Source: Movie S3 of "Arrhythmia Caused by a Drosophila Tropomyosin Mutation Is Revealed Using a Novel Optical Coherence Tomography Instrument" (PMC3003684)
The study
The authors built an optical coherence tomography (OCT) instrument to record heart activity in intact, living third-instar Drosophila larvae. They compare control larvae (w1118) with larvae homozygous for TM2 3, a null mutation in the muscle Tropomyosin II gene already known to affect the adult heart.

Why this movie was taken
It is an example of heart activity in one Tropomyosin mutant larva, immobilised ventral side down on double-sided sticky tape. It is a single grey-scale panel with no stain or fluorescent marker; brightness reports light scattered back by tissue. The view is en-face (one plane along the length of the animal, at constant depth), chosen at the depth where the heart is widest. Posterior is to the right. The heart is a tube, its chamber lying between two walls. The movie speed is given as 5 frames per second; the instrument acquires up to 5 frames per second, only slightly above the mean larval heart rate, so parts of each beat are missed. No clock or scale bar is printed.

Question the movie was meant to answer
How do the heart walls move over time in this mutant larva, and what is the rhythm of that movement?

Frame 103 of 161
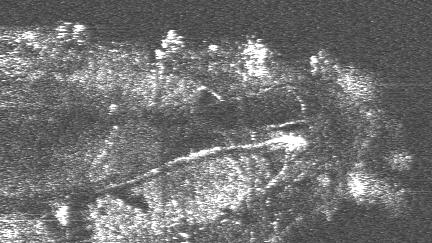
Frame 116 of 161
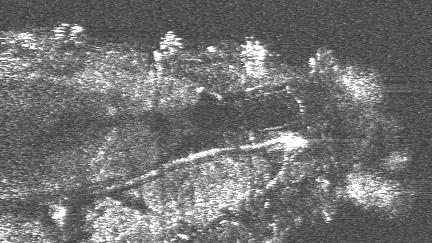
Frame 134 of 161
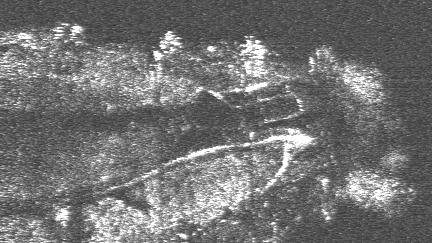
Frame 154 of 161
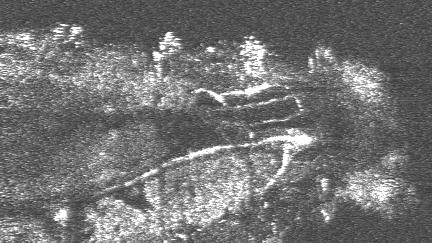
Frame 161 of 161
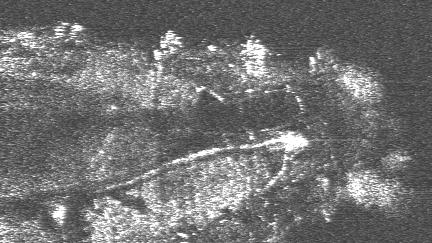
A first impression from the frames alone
Restart is stepwise: one isolated full squeeze, a gap of about 1 s, then a locked rhythm with the first beats caught only partway. Seen: the notes record a single strong squeeze at frame 125, an open chamber until about frame 130, then narrowings every second frame, two of the early ones partial. Frames 134 and 138 show full narrowing. Trachea and fat body barely move. Inference: the first beat may be an escape beat from a pacemaker recovering from suppression, with a warm-up before regular firing. A full first beat after long rest argues against loss of contractile force. The partial beats may instead reflect sampling phase, and a beat could have been missed in the gap.

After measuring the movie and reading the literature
Paused mutant heart restarts with one lone beat
After up to 20 seconds without a visible beat, one mutant fly larva's heart gave one full squeeze, looked open for about a second, then beat regularly; the seemingly weak early beats are most likely a slow camera catching beats partway.

A stopped larval fly heart can restart in several ways. In this one tropomyosin-mutant larva the restart looks stepwise, and most of what the first reader saw is there. What caused it, and whether it is special to the mutant, could not be tested: there is no fast or electrical recording and no control restart.

The heart beats in frames 1-26. Between 26 and 27 the body changes posture abruptly. No beat is then seen until frame 124. From about frame 77 the rear chamber is plainly visible and still; earlier it is distorted, so arrest there is less certain. At frame 125 both walls move inward, from about 37.5 to 19.9 pixels apart. All four frames 126-129 are at rest. Narrowing returns at 130 and then in 16 of 16 even frames. The silence is five frames beat to beat, one second at the stated speed.

Two readings need separating. The first is that early beats were small. In frame 132 only the rear end of the upper wall has moved, in 134 about five of eight segments, and by 140-144 all eight. This fits a tail-to-head wave caught at different moments. Similar partial views occur in 4 of 13 later beat frames and 9 of 15 before the pause. Against this, all three of the first views after the gap are partial, which chance gives about 6-12% of the time, and frame 130 is long but shallow. Sampling is the better explanation, not a proven one.

The second is that the first interval was long. This is likely. The pre-pause rhythm fits 1.94 Hz and its alias 3.06 Hz equally well. At the faster rate one beat could hide near frame 127; simulated regular trains gave the empty gap in 3-11% of trials, and never at the slower rate. These figures assume unchanged beat duration.

The full first beat argues against lost force as the immediate reason for the pause. An escape beat is a guess.

The control movie has no pause; the other mutant movie has a short, messier stop, so the sequence repeats in 0 of 2. The source paper uses this movie to show pausing and does not describe restarts, but its Doppler trace in Figure 3B shows a lone strong burst, about 2.7 s of near silence, then renewed beating. An earlier study reported arrest with body contraction and, under sustained pressure, a restart irregular at first. After crawling, its normal larvae restarted faster; a long first interval might be a mutant difference, but one event cannot show that. The finding is real and ordinary.

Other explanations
1. Regular train from the first beat with one beat hidden between 127 and 128: about 10%. For: possible if the excursion lasts under one frame; the pre-pause rate may be aliased, so beats there were probably missed; a period near 2.5 frames fits 125 and 130. Against: 4 of 4 frames at rest and simulations.
2. True amplitude warm-up over 130-134: about 10-15%. For: 3 of 3 early views partial (26.1, 29.8, 22.5 px, then 19.5); frame 130 is long but shallow. Against: frame 125 is full, the size order is not rising, and partial views occur in 13 of 28 other beat frames.
3. Movement or depth shift mimicking a beat at 125: under 3%. Trachea and fat body are still; both walls move inward and return in one frame.
4. Duplicate or spliced frame at 125: under 2%. A cut between 26 and 27 cannot be excluded, so pause length rests on the stated frame rate.
5. Mutant-specific pacemaker defect: cannot be judged.

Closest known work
Nearest: PMC2932686 (opened by passages), third-instar larvae, Painless/TRPA. Arrest in diastole of 2-3.5 s with body contraction; under maintained pressure the heart restarts after 30 s 'initially arrhythmically', then recovers its rhythm; after pressure removal it restarts slowly. Same: movement- or force-linked stop, irregular restart. Differs: no tropomyosin mutant; after crawling arrests the rate is transiently FASTER.
PMC3003684 (source, opened): Fig 3B plots a lone strong beat, silence and resumed beats in a mutant, not discussed.
PMC7324573 (opened by passages): 10 s optogenetic arrest, heartbeat restarts at once and regularly. Differs: imposed arrest.
Left as new: only the exact intervals of one restart in one mutant larva.
Search results not opened: PMC6789470, PMC4758921, PMC11699522.

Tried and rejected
First count treated all pre-pause beats as caught (period 2.56 frames), which would rule out a hidden beat. Rejected: the alias at 1.634 frames fits equally and lies within the paper's rates.
Template matching of post-pause frames to pre-pause phases: correlations 0.3-0.8, phase of 130 ambiguous; no sub-frame intervals claimed.
Wave phase along the heart before the pause was too noisy to settle the alias.
Small wall shifts in 104-121 checked as weak beats: 1-3 px, following slow posture recovery.
The exact tests printed by a check were cut off; values given were worked out by hand from a check gaps.

